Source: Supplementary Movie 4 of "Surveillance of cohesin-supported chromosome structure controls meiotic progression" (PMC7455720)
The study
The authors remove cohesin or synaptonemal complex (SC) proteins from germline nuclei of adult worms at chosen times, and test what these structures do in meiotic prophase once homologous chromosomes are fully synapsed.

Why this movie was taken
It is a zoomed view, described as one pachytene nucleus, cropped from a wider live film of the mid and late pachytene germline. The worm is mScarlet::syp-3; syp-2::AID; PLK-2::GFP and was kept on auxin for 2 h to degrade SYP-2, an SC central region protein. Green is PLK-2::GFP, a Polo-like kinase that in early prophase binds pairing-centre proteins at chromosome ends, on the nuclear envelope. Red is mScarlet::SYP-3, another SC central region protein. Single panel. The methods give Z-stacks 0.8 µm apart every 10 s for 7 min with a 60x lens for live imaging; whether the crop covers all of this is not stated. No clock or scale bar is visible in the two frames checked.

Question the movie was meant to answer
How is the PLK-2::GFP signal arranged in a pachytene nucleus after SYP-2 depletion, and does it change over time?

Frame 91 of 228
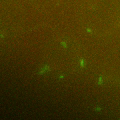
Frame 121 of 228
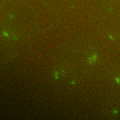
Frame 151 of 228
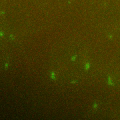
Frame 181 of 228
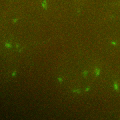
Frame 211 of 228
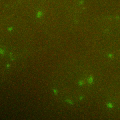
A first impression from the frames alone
The same two PLK-2 patches repeatedly part and return, with shrinking excursions that settle at a steady spacing. Seen: after the rod divides (frame 84), the gap opens to about two-thirds of the nuclear diameter (91), closes to contact (116-129), opens to about two-fifths (148-151), narrows to about a quarter (161-168), opens to about a third (174-181), then narrows slowly to about a quarter by 226. The two seem to meet only each other. Random encounters along the envelope would not predict one faithful partner and decreasing amplitude. Known: nuclear motion is heavily damped, so this cannot be inertial ringing and needs active pulls against a restoring link. Inference: a compliant tether may join them (homologs held by a crossover intermediate, entangled axes or shared envelope attachments), with pulling weakening over time. Neither patch was followed between stacks or in depth.

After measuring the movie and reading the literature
Two chromosome-end patches re-meet while the gonad slows
In one worm nucleus two glowing chromosome-end patches part, touch again once and then rest a short distance apart, but patches in nearly all other parts of the same film also slow down, so the settling is not evidence of a special spring-like link between these two.

When the synaptonemal complex is removed, chromosome ends carrying PLK-2 patches move over the nuclear envelope again. The first reader followed two patches that part and rejoin with shrinking excursions, and proposed a spring-like tether.

What cannot be tested comes first. There is no chromosome-specific marker, only a 2D view at about 10 s, and no crossover-less control, so partner identity is unknown.

The motion is real, in one pair in one nucleus. The film has 38 distinct images, cropped from Movie 3. The gap rises from 10 to 27 px, falls to 6 for four images, reopens to 16, dips to 9, rises to 13 and creeps back to 9. That is one return and a small wobble. While joined, the patch shows changing lobes, so which piece came out is unknown. A third patch later comes nearly as close to the dim one.

The damping is shared. Relative steps fall in this pair to a third, and in all five other pairs of the nucleus to 0.36-0.75; late spacing is equally steady in all six. Across Movie 3 steps are smaller in the second half in 38 of 41 tiles, also when only the brightest foci are kept. A settling gap is what a pair would show as movement runs down. Why it runs down is untested: the worms are in levamisole under a sealed coverslip, and inhibited respiration reduces such movement, but a biological change is possible.

The return alone does not need a link. Independent walkers with slowing re-meet in 35-38% of runs, and show return plus three shrinking maxima in 11-12%; a stricter pattern is about 2%.

One result goes the other way. Elsewhere in Movie 3, parted pairs returned in 7 of 12 cases against 19 of 133 never-touched pairs. Requiring two images apart gives 2 of 7 against 14 of 113, no clear excess, yet a 9 px contact limit keeps one (6 of 13 against 15 of 109). Memory-free simulated walkers through the same tracker give 62 of 147 against 281 of 950, so part of the excess is method. Brief rebounds to the same partner remain possible. Crossover sites also persist after SC loss, which keeps a link plausible.

The paper states fusion and splitting as the point of this movie and plots average speeds. Earlier work counted such events in wild type and syp-2 mutants, and yeast loci repeatedly join and part.

Verdict: positions confirmed, repeated damped rebound overstated, tether not supported but not excluded, behaviour known.

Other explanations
1) Residual link between homologous ends (crossover, axes or shared envelope patch), about 15%. For: excess of returns in some versions of; Supplementary Fig. 4e shows 6 COSA-1 foci in roughly 90% of late pachytene nuclei after 4 h auxin, so crossover sites persist; tethers bound locus pairs in yeast. Against: damping is shared by other patches; partner identity is unknown; X pairing centres stay paired in over 95% of nuclei (Supplementary Fig. 4b), so a widely split pair is unlikely to be the X (inference). 2) Exchange of ends during contact, so that the returning and leaving patches differ: about 40% and compatible with the main reading. 3) Projection or rotation: only 2D is available; rigid rotation alone is unlikely because pairs in the nucleus change differently early on. 4) Drift, bleaching, repeated frames: repeats are accounted for, the pair does not fade, drift cancels in relative positions. 5) Slowing produced by detecting more foci: not the main cause.

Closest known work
Nearest: PMC2991264 (opened, passages): SUN-1 patches fuse and disperse, 1-10 events typical and up to 25 per 15 min; contact under 1 min in 71%; in syp-2(ok307) fewer events and longer contact. Same behaviour with a sister marker; it does not test partner fidelity. PMC3591285 (opened, passages): in syp-2 germlines patches keep moving toward each other, fusing and splitting, except in the last rows. PMC8944930 (opened, passages): tagged homologous loci in yeast repeatedly join and part, modelled as diffusion plus a few linkages; closest to the tether idea, but with known loci in 3D. PMC3649994 (opened, passages): blocked respiration or dynein loss impairs SUN-1 movement. Left as new: only the untested question of whether parted patches return preferentially to each other after SC removal. Not opened: PMC8656277, PMC9908027.

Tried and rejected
Spliced frames: only sixfold repeats. Bleaching of the pair: no trend. Extra faint foci as the cause of slowing: rejected. Movie 1 as no-auxin speed control: inconclusive, weak foci and forced counts. Pair gaps from Imaris balls in Movies 5-6: exploratory, links across merges uncertain. Gap autocorrelation: -0.39 at 5 steps, then near zero, 25 points. First return test (3/11 v 28/218 to 8/14 v 35/159) lacked a nucleus check; the nucleus check in a check misses some nuclei and marks false ones in the gut; a check gave no output. Many versions were run without correction. The source pair was recovered by the tracker at 9 px, not at 8 px. Movie 2 not opened: its legend says it has no aggregates.

